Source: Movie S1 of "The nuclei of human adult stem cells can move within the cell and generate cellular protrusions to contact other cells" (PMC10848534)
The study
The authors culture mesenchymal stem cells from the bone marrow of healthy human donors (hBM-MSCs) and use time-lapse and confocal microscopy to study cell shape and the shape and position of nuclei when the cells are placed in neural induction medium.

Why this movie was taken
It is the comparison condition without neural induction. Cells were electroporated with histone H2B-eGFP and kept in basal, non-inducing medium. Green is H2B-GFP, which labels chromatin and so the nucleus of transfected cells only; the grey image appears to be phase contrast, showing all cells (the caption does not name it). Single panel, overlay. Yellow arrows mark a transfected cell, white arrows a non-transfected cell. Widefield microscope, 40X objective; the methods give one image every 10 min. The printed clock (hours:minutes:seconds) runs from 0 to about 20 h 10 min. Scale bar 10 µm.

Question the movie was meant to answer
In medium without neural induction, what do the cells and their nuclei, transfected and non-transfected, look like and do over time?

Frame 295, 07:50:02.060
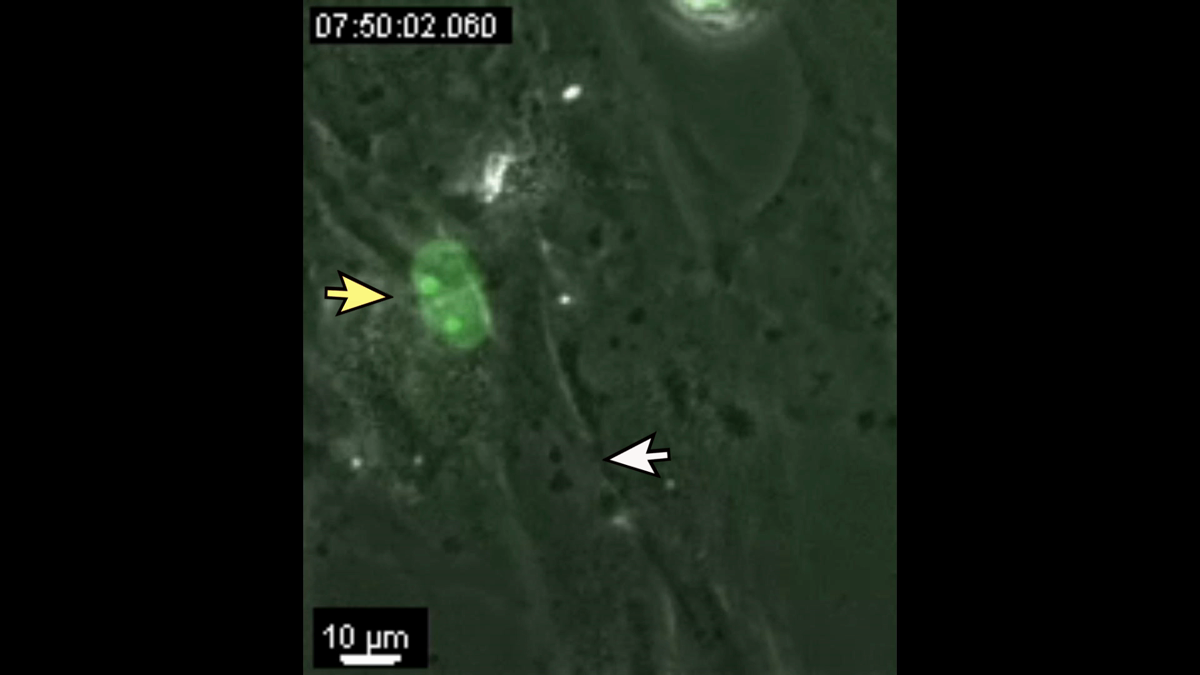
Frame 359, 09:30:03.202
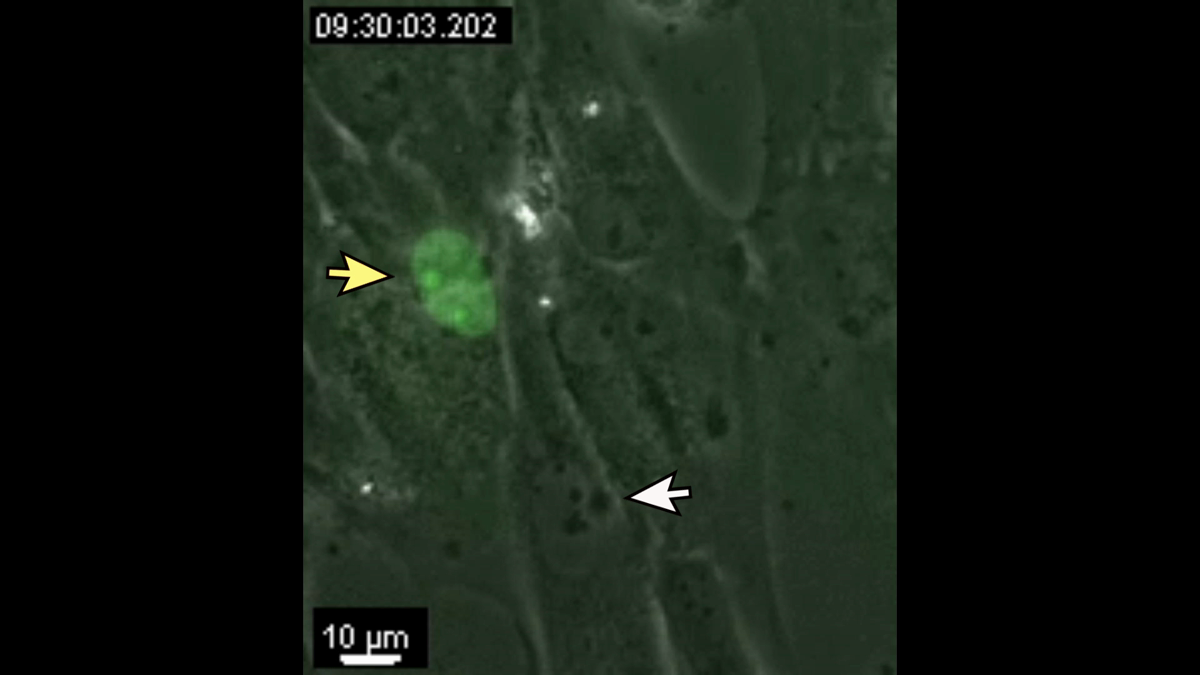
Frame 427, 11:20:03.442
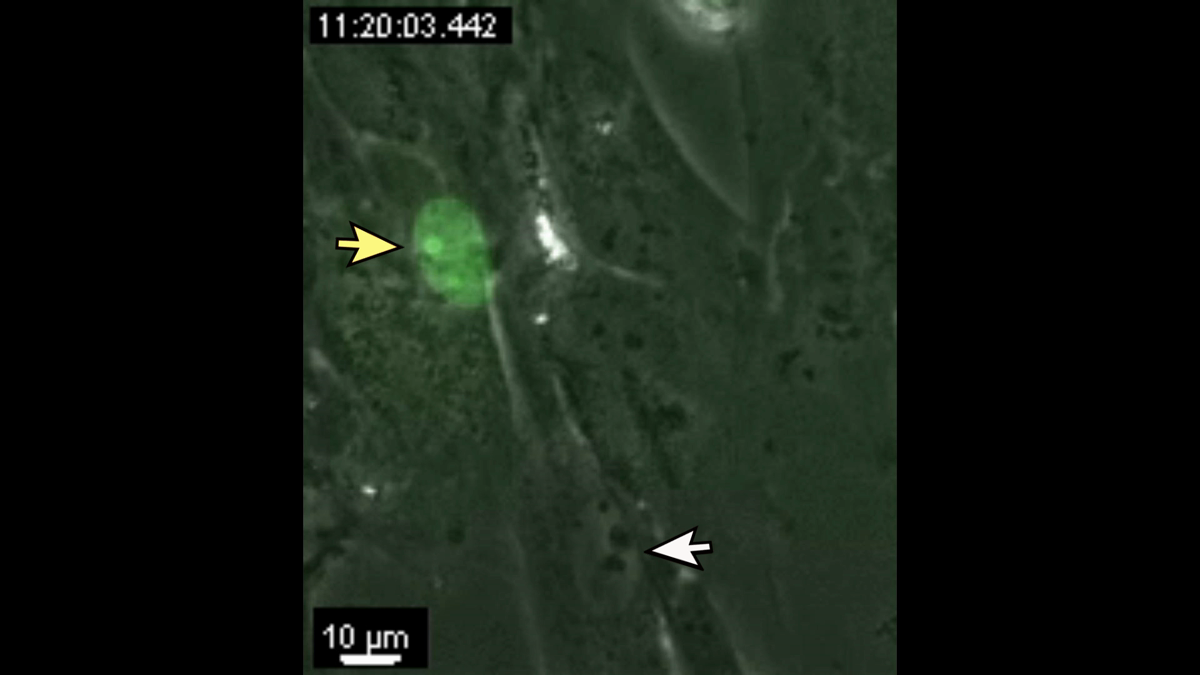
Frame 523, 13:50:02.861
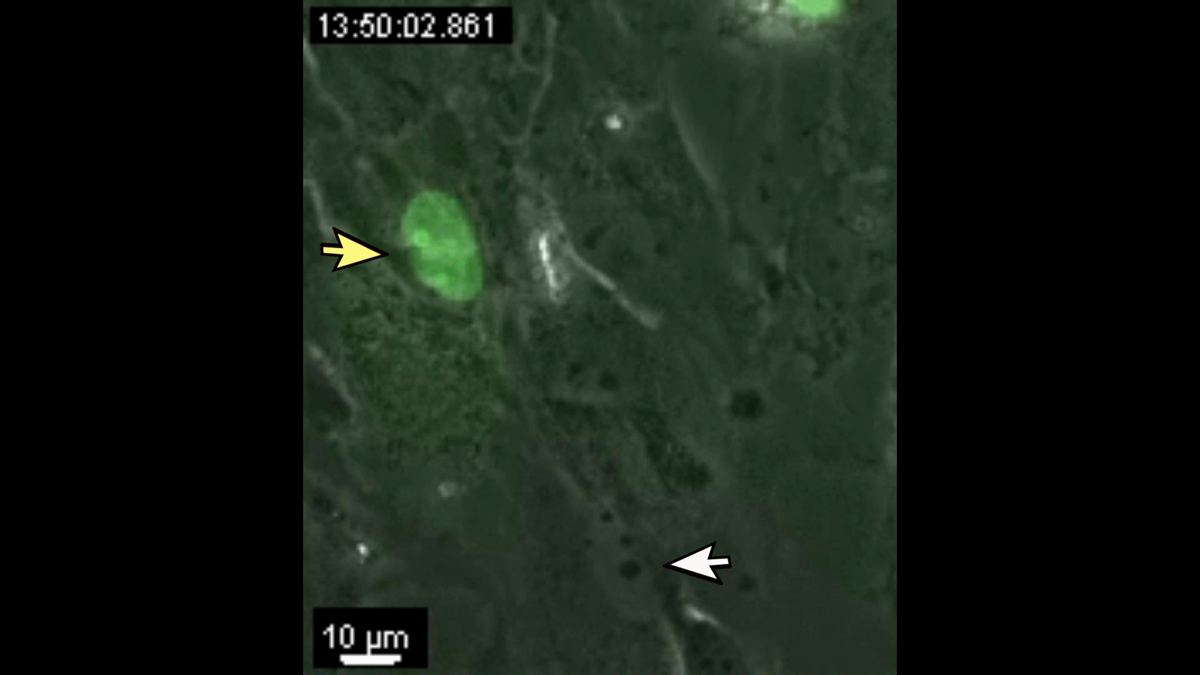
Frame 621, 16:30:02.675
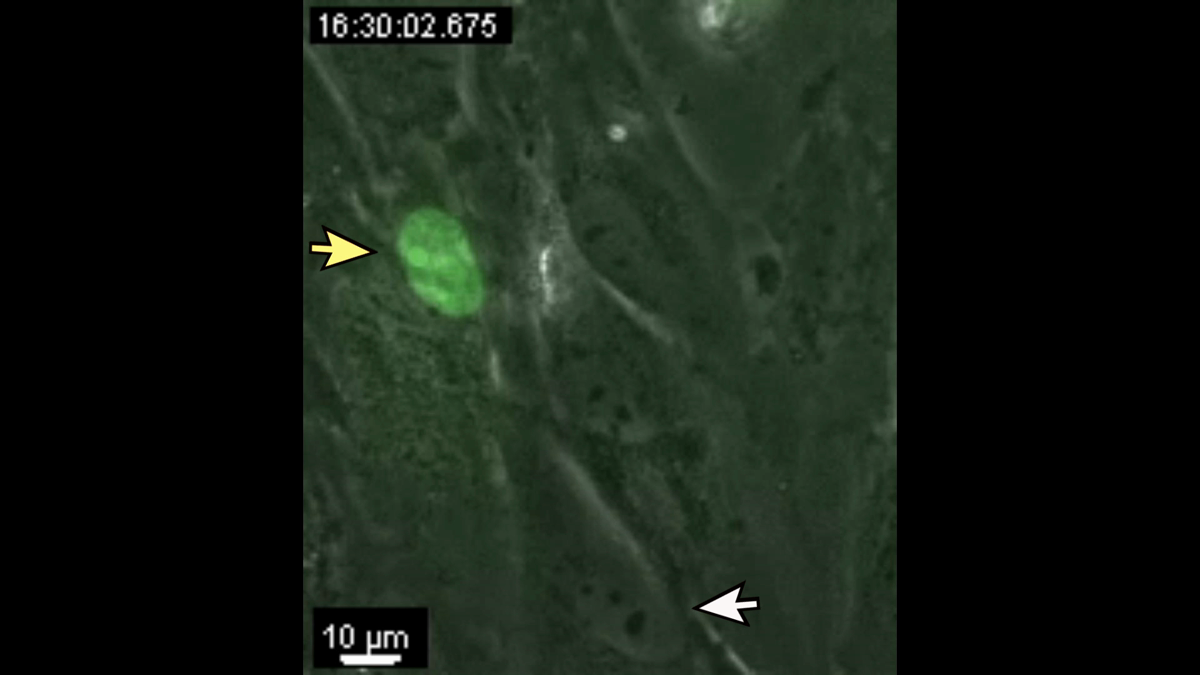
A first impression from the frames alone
A transverse waist and band divide the nucleus hours earlier than noted, before its advance, and recur at mid-length. Seen: by 07:50–08:00 a line crosses the nucleus and separates two zones of H2B-GFP. At 09:10–09:40 it looks two-lobed, with shallow notches at the line. The outline is smoother by 10:20, when the nucleus is advancing. Pale and dark bands at about mid-length are clear again at 13:50–17:10 and 18:20–20:10. The notes place the pale band at 13:50. Inference: one mechanically weak transverse groove, a lamina fold or an indentation by an actin bundle may persist and open or close with load, with the waist reflecting compression before movement. Recurrence at a similar place argues against random focus noise, but widefield focus can still change how visible it is. Such lobing without induction is a useful baseline for the nuclear shapes reported after induction.

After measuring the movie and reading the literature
Band across nucleus is an overlapping phase-contrast strand
In the one nucleus available, the line that seems to pinch it in two is almost wholly in the phase-contrast image, where a strand stays roughly in place while the nucleus slides past it; the fluorescent chromatin outline shows no waist.

The first reader saw a line divide a stem-cell nucleus in non-inducing medium, with a waist at about 9 h and recurring mid-length bands, and proposed a persistent weak groove. Everything here rests on one nucleus in one movie. Lamin, actin, membrane and depth were not imaged, so the cause of the line cannot be tested directly.

What went against my reading comes first. A faint fixed GFP ripple of about 3% lies near mid-length, clearest after about 13.5 h. The line drifts partly with the nucleus late on, and the first left-half track was weak (r = -0.49). Movie compression could hide a GFP dip much below 10%.

The line is real in the merged movie but is almost wholly in phase contrast. I reduced the file to 122 time points and separated green excess from phase. Aligned phase images show the line; GFP images show an oval with two bright spots. At the moving line phase falls 18% while GFP changes +0.3% (95% CI -0.3 to +1.0%). Simulated compression still let a 10% dip show as about 6%. The GFP outline has no waist: solidity is 0.980 at 9-10 h and 0.977 before.

Nor does the line keep one place on the nucleus. It sweeps about 59 px along a 114 px nucleus and back, while two chromatin spots stay within 1.6 px SD. Its position mirrors the nucleus's travel in 4 of 4 time windows (r -0.92 to -0.97), as expected if the nucleus slides past something that moves little. The left half agrees more weakly once the fixed pattern is removed (r = -0.74).

The authors' Fig. S2 shows phase alone: a dark strand, above the nucleus at the start, later runs through the nuclear area and beyond its edge. An overlapping cell process is the simplest inference; which cell owns it is untested.

Real lobes are plain in GFP in 2 of 2 induced cells, and in S13/S14 an overlay line has a matching GFP feature (Fig. 6). So a true fold can show with this reporter.

The paper says control nuclei did not change shape; for lobing, this nucleus agrees. The nearest opened result, lamin indentation under actin cap fibres (PMC5730574), is a real dent and differs. A shallow travelling dent remains possible at about 5%. The finding is an overlay artefact and gives no lobing baseline.

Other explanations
Fixed groove or lamina fold as the cause of the visible line: about 2%. For: a fixed ~3% GFP ripple near mid-length. Against: the visible line moves along the nucleus, which is the first reader's own refutation condition, and the outline has no waist.

Overlying process or actin bundle making a shallow travelling dent: about 6%. For: fits the motion and the late coupling. Against: no GFP or outline change at the line, though weak dents could be lost in compression. S13/S14 show that a real fold can be visible in GFP.

Focus change: about 1%. It could alter visibility, not give an ordered path tied to nuclear position.

Compression before advance: about 1%. GFP solidity is 0.980 at 9-10 h, no lower than before (0.977).

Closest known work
PMC10848534 (source, opened): same nucleus, separate phase panels showing the strand; says no shape change, which the GFP outline supports for lobing in this nucleus.
PMC5730574 (opened, keyword passages): lamin A/C indentation marks along actin cap fibres under prolonged stretch; a real dent in lamin, whereas here no dent is seen and lamin is unlabelled.
PMC11923911 (opened, keyword passages): nuclei cyclically enter and leave substrate microgrooves; a real deformation, unlike here.
PMC13650492 (search result only, not opened): nuclear wrinkles in epithelial cells.
Left as new: nothing biological; only the correction that the band in this overlay is not a chromatin boundary.

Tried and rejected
Stage drift. Repeated frames: reduced to 122. Outline threshold: 30% gives the same solidity. Compression hiding a GFP groove: largely rejected for dips of 10% or more, open below that. Blindness of the aligned test to a fixed band: real, so tested separately; found the ~3% ripple. Debris at 6:00 disturbs one time point. S8/S14 solidity used a different mask, so that comparison is qualitative. Could not be run: lamin, actin or membrane labelling, z-stacks, a second non-induced nucleus.

